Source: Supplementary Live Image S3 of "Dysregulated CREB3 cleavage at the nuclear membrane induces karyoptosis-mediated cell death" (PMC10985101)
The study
The authors work on CREB3, a membrane-anchored transcription factor, in cultured human cancer cells. They express the full-length protein (CREB3-FL) or its cleaved form without the membrane anchor (CREB3-CF, amino acids 1-230) and examine the cells, in particular their nuclei.

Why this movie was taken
It is one of three live recordings of SK-MEL-2 melanoma cells stably expressing empty vector (mock), CREB3-FL or CREB3-CF. The file carries no condition label; from the order in the text this third one is probably CREB3-CF, but that is not certain. Imaging is label-free holotomography (Tomocube HT-X1): there is no fluorescent marker, and grey level is expected to follow refractive index (brighter = higher). Single panel, marked XY. The printed clock runs from 00:00:00 to 12:00:00 over 289 time points, so about 2.5 min apart; the file repeats some frames. Scale bar 5 µm.

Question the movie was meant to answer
Do the nuclei and the cells change in shape or appearance over 12 h, and if so, how and when?

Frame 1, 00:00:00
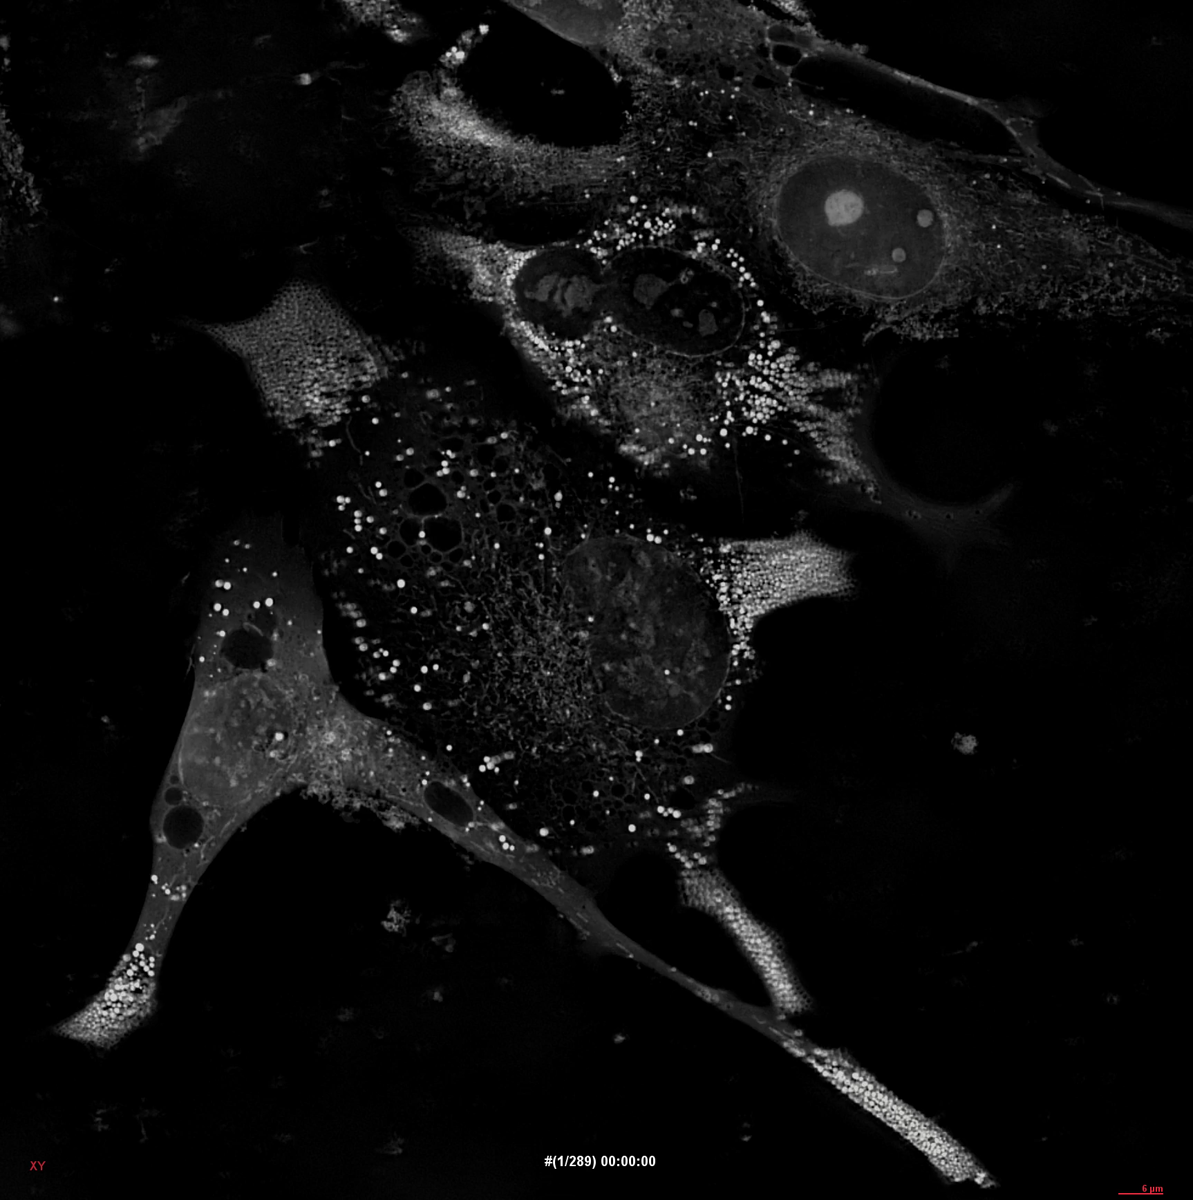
These SK-MEL-2 melanoma cells probably express CREB3-CF, though the file does not confirm it. CREB3 normally sits in the ER membrane, and work elsewhere indicates that proteolysis releases its N-terminal part to enter the nucleus and regulate genes. The cleaved form skips that step, so the experiment asks whether constant supply of the soluble factor alters nuclei and cells. Contrast here comes from refractive index, roughly local dry mass, so no signal reports CREB3 itself.

At the start, the cells are spread, branched and mostly intact, but differ widely. The upper-right cell has a smooth oval nucleus with compact, dense nucleoli. Its neighbour shows two abutting nuclear profiles, from either two nuclei or one deeply lobed nucleus. The large central cell has a broad, mottled nucleus with a traceable envelope, beside a network of threads that are probably mitochondria, and low-index, probably fluid-filled vacuoles. The slender lower-left cell has denser cytoplasm, a less distinct nucleus and several vacuoles; it may be thicker or more condensed.

Dense round granules crowd the ends of several processes, as melanosomes do in melanocytes, but lipid droplets could look the same. One frame cannot tell whether the unusual nuclei reflect CREB3 or existing variation between tumour cells.

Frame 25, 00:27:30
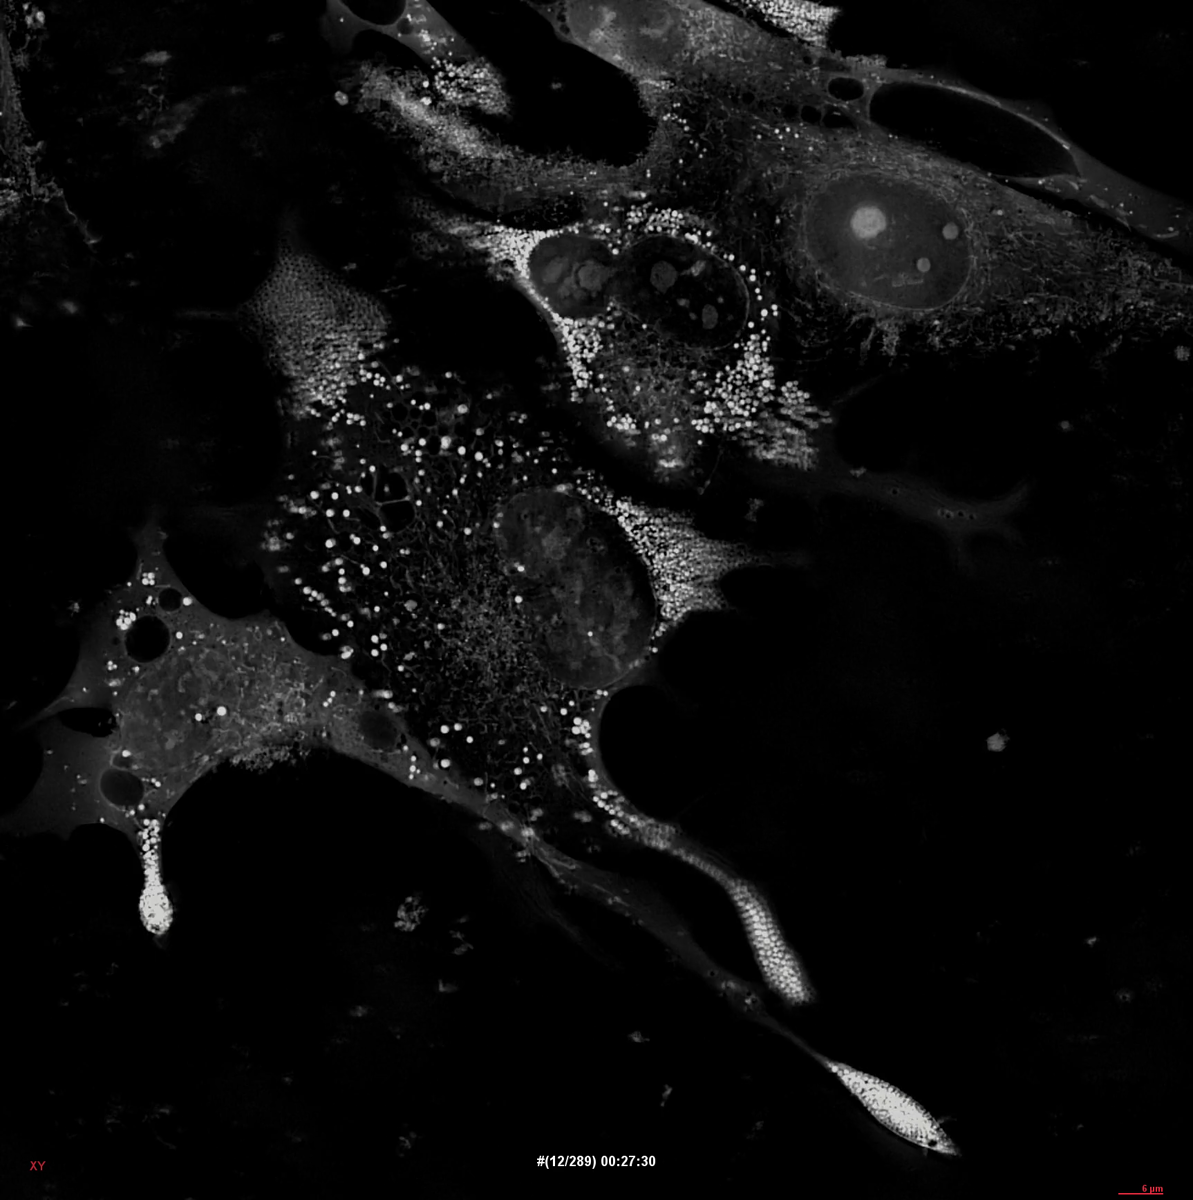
The cells are remodelling their attachments and moving, while their nuclei stay intact. The lower-left cell shows this best: its broad upper lobe withdraws by 15 min as a smooth lobe bulges from its outer side, pointed extensions grow there by 20 min, and its granule-filled lower process then thins and pulls in to a short club as the body shifts away from the central cell. Its long process narrows behind a granule-packed, spindle-shaped tip. Probably actomyosin contraction and loss of adhesion drive the shortening, crowding granules into less space.

The central cell carries its nucleus roughly 14 µm, away from its own tail and toward the side where that neighbour lies, while its granule-rich side process recoils and broadens against the nucleus. The upper-right nucleus barely moves relative to the debris, so this is not just stage drift. The central nucleus becomes slightly more elongated and keeps its envelope, as expected if the cytoskeleton tows and squeezes it. Nucleolar profiles in the two-lobed neighbour look rounder, though a shift in focal plane could explain that. Without the control movies, none of this can be attributed to CREB3.

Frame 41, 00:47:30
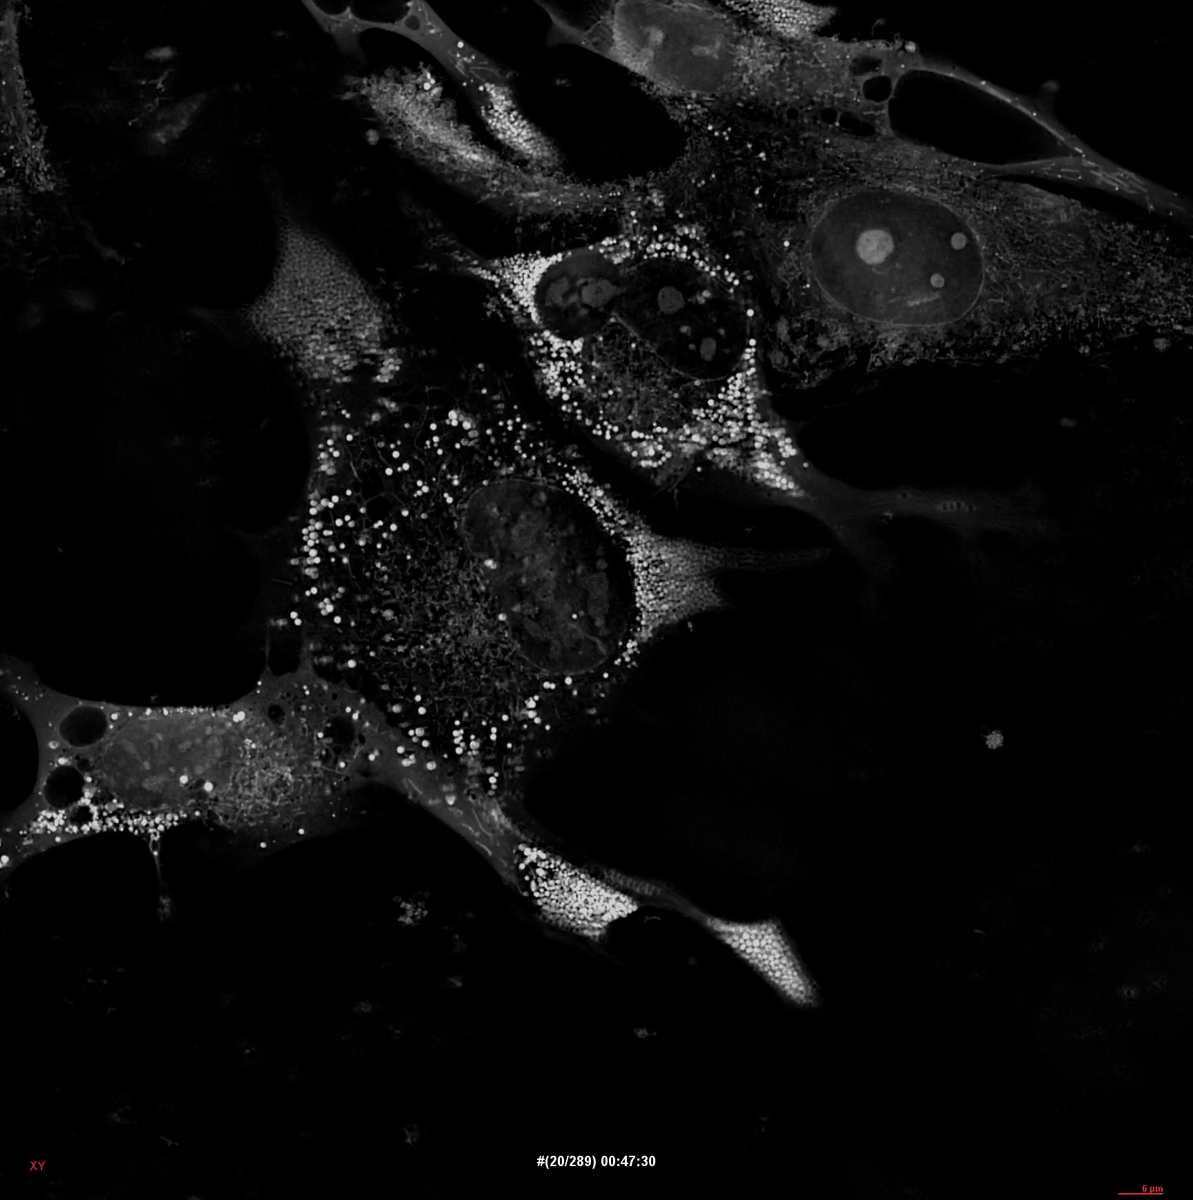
The lower-left cell is pulling in its rear. Its granule-packed tip travels roughly 50 µm toward the cell body in 20 min, fastest until about 37 min and then somewhat slower, while the shaft behind it thickens. The likely cause is adhesion release at the tip followed by actomyosin contraction. The club on its lower side is also reabsorbed, leaving a thin retraction fibre and returning granules to that margin as the body elongates away from the central cell. Its nucleus now shows a clear oval outline, so the indistinct nucleus noted at the start was probably a matter of thickness or focal plane.

The central cell's tail behaves differently: its tip holds nearly the same position and fans out, while granules thin along the stalk, suggesting an adhesion that still resists tension. The crisp concave edge beside it gives way to a faint margin from about 40 min, perhaps a thin lamella spreading.

The nuclei shift only modestly, with envelopes and lobes preserved.

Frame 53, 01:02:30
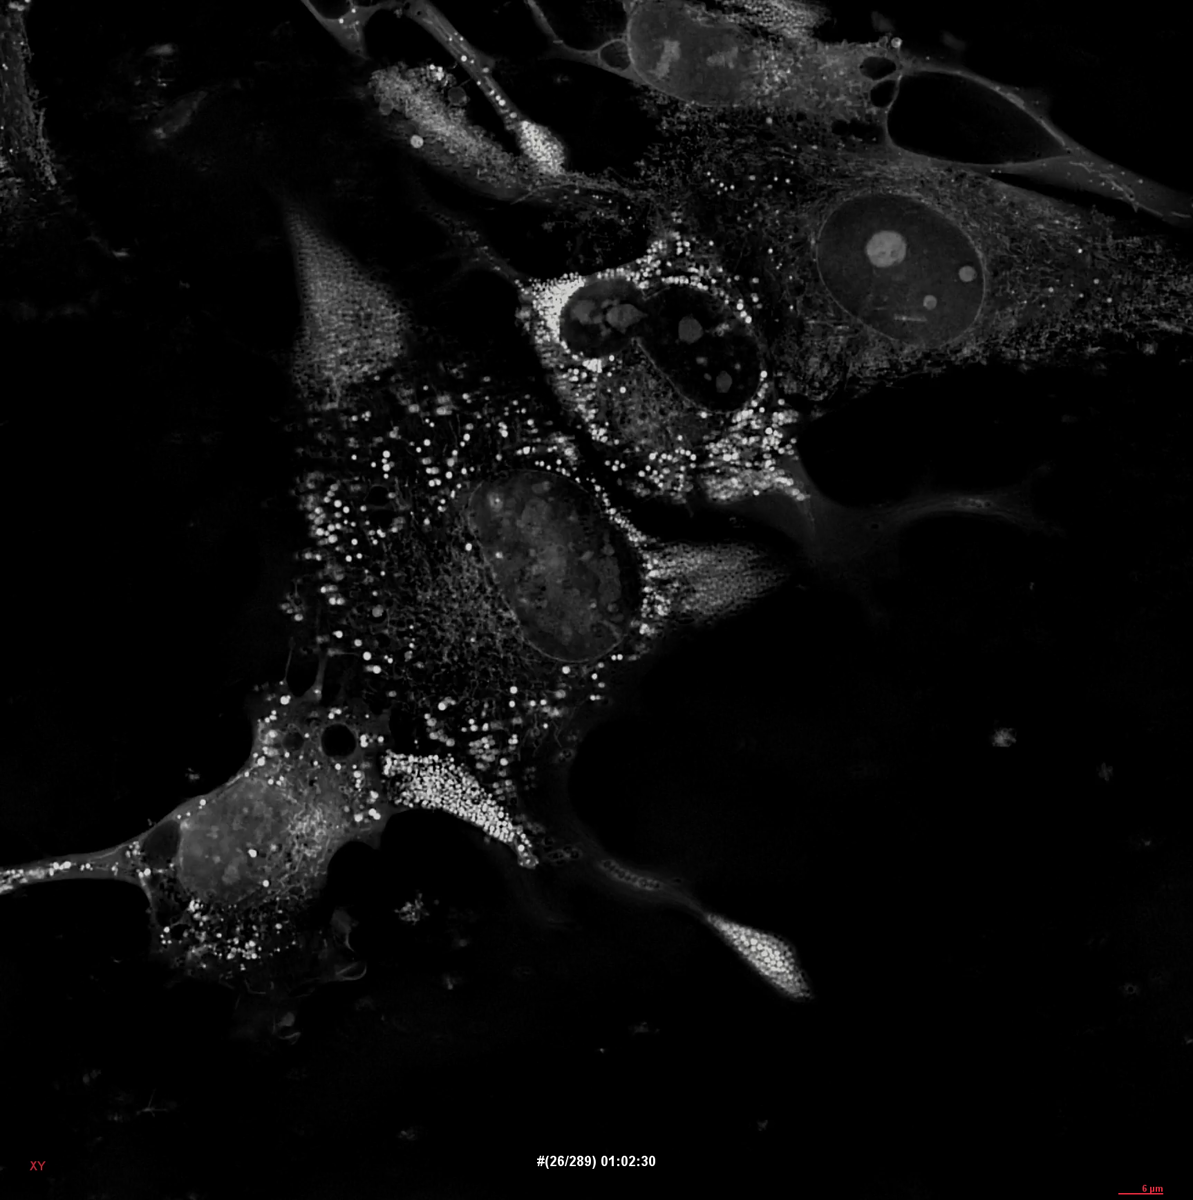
The lower-left cell is turning as it retracts, opening a new front on its lower side. A thin lamella starts there at about 50 min, and by 55 min granules have entered it and it covers the old retraction fibre; curled ruffles edge it later. This suggests local actin assembly, possibly favoured by the collapsing rear. The granule-packed tail end shortens another 15 µm or so against the body, while the opposite, outer side thins into a narrow stalk. The nucleus moves roughly 13 µm toward the new front and changes from a long oval to a rounder profile, probably because the stretched body has relaxed, though tilt could contribute. Its outline stays continuous.

The central cell's left margin pulls in while its side process re-extends several micrometres, reversing its earlier recoil. Its distant tail stays anchored but narrows back to a spindle, so the fanning noted before was transient. Its nucleus remains mottled and intact, and the two-lobed nuclear profile persists in its neighbour. Nuclear change so far looks coupled to movement.

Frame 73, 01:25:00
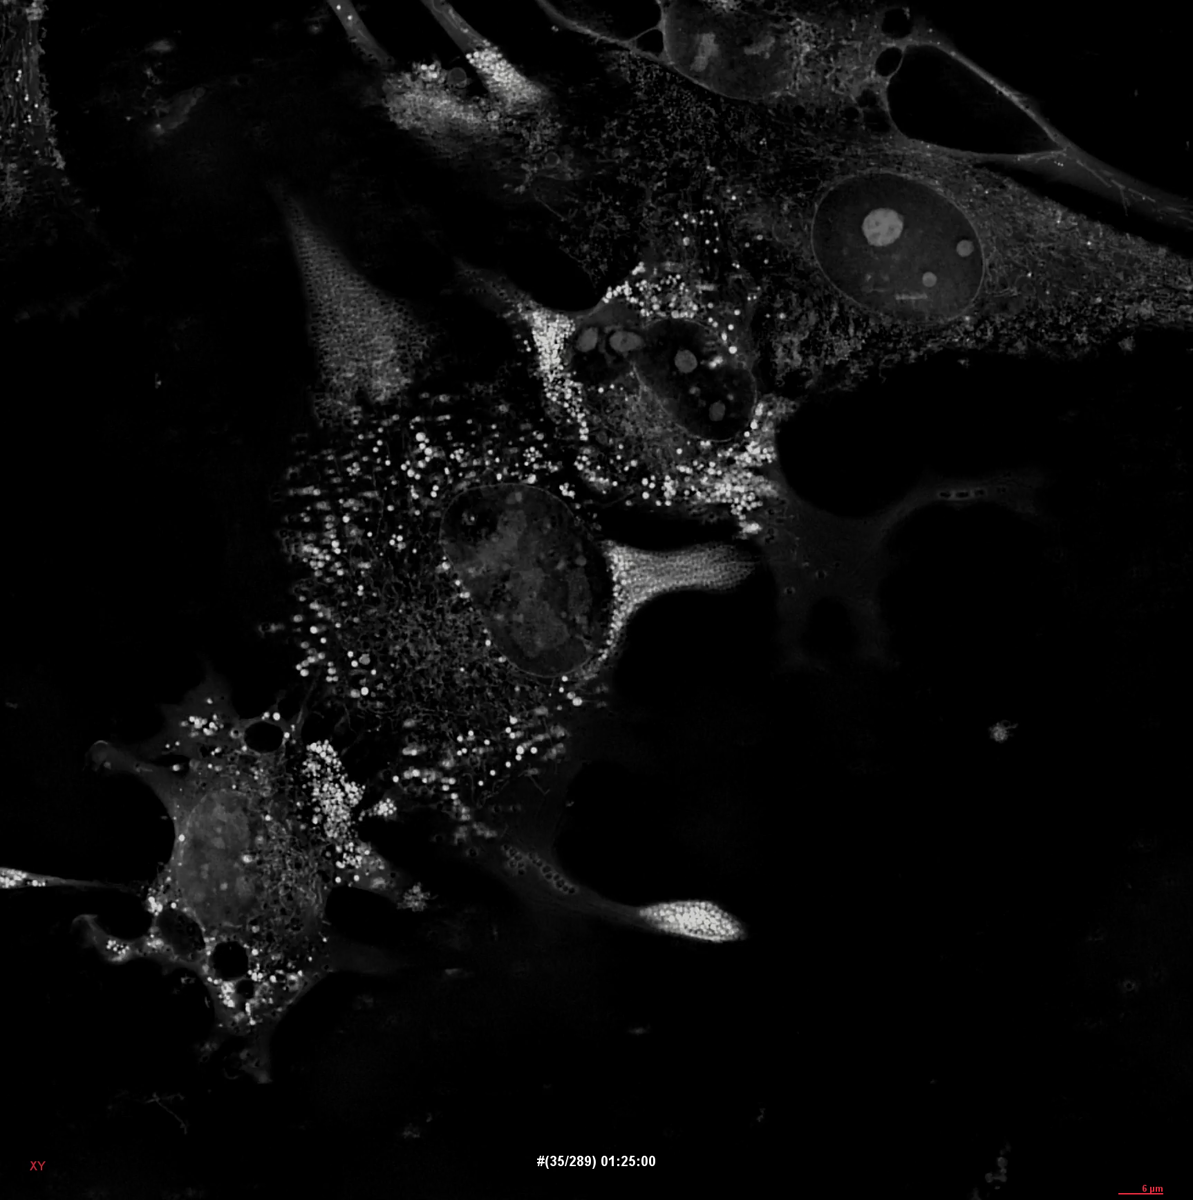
The lower-left cell finishes absorbing its rear and becomes multipolar. Its granule-packed tail spreads into the flank facing the central cell by about 01:17, while short lobes extend from several sides and the opposite stalk thins to a thread. Loss of a dominant rear probably lets protrusions compete. Vacuoles appear beside the lower front from about 01:05, perhaps by macropinocytosis at the earlier ruffles, though existing vacuoles could have moved there.

The central cell's tail now gives way: its tip holds until about 01:12, then slides roughly 10 µm and rounds into a club. That suggests adhesions finally yielded to tension. Its side process narrows into a concave-edged stalk, and the nucleus shifts a few micrometres away from it, becoming rounder with coarser mottling; relaxed tension or a changed focal plane could explain this.

The two-lobed cell spreads a thin, forked lamella, while its smaller nuclear profile loses contrast and its clustered nucleoli appear separate, perhaps through rotation. No nuclear envelope visibly breaks down.

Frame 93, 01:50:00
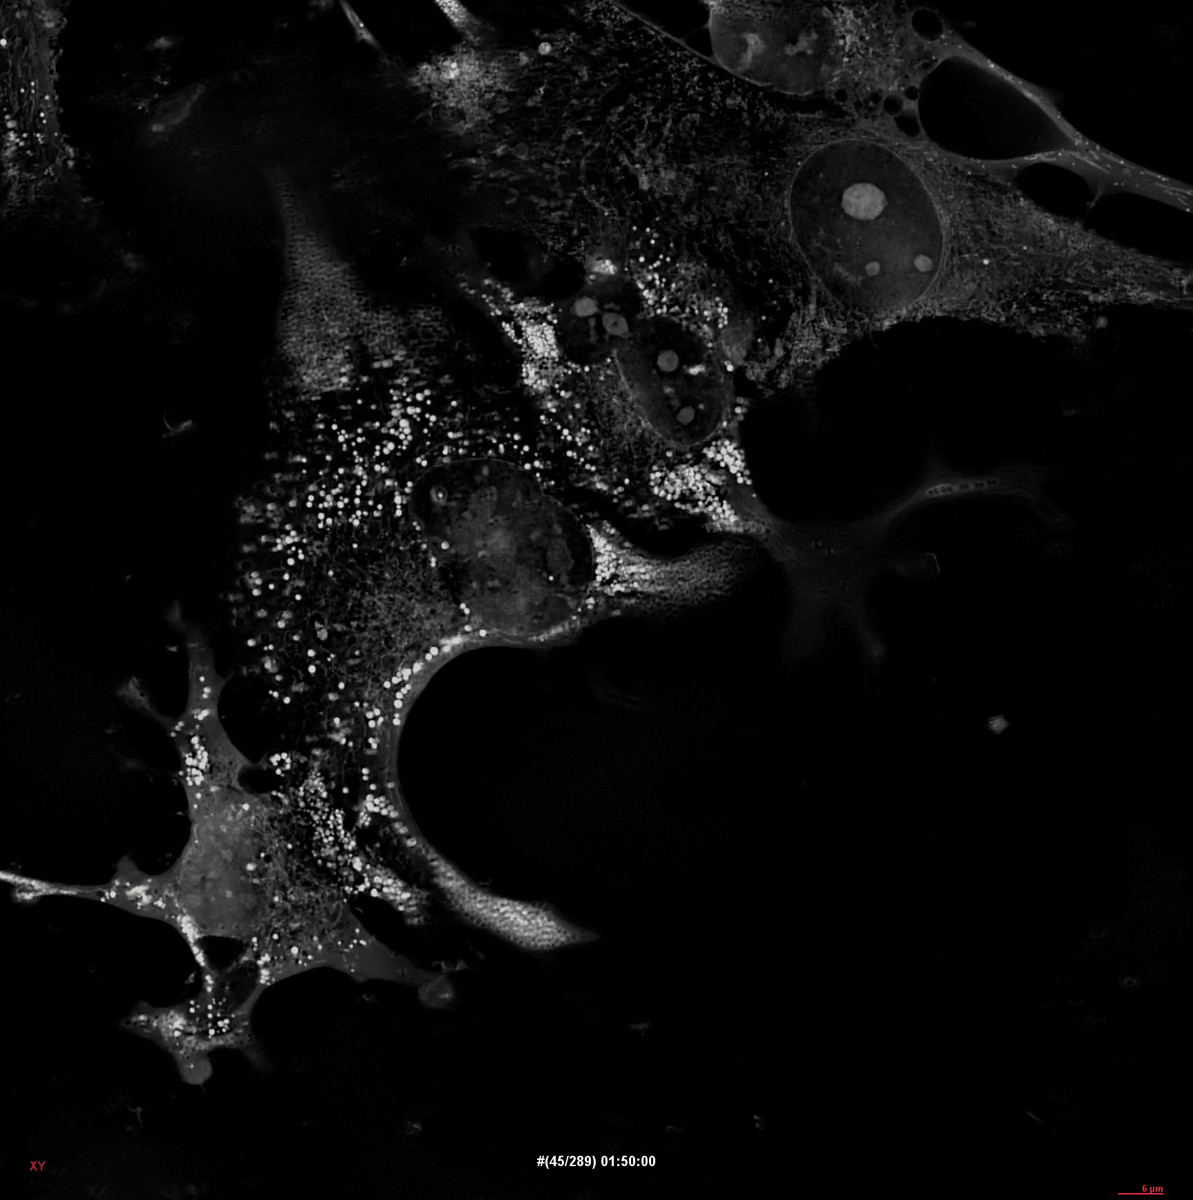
The central cell is hauling in its trailing side. Its tail slides about 20 µm, half of that between 01:30 and 01:35, then slows and tapers along the cell edge, as if catching on new adhesions. The faint lamella between tail and nucleus withdraws, leaving a smooth, granule-lined arc that reaches the nucleus by about 01:45. Such an arc suggests contractile actin bundles pulling between two anchors, here the tail and the side process, which fans out again. The nucleus moves about 5 µm away from the advancing arc, its envelope intact.

The upper-right nucleus, nearly still at first, now shifts about 5 µm and turns roughly 35°. Its three nucleoli turn together, so its upright oval is largely rotation, probably driven by cytoskeletal forces, rather than deformation.

The lower-left cell lengthens its upper arm and branches below. Angular gaps now lie between those branches, so some of the earlier "vacuoles" there may have been enclosed spaces, which weakens the macropinocytosis idea.

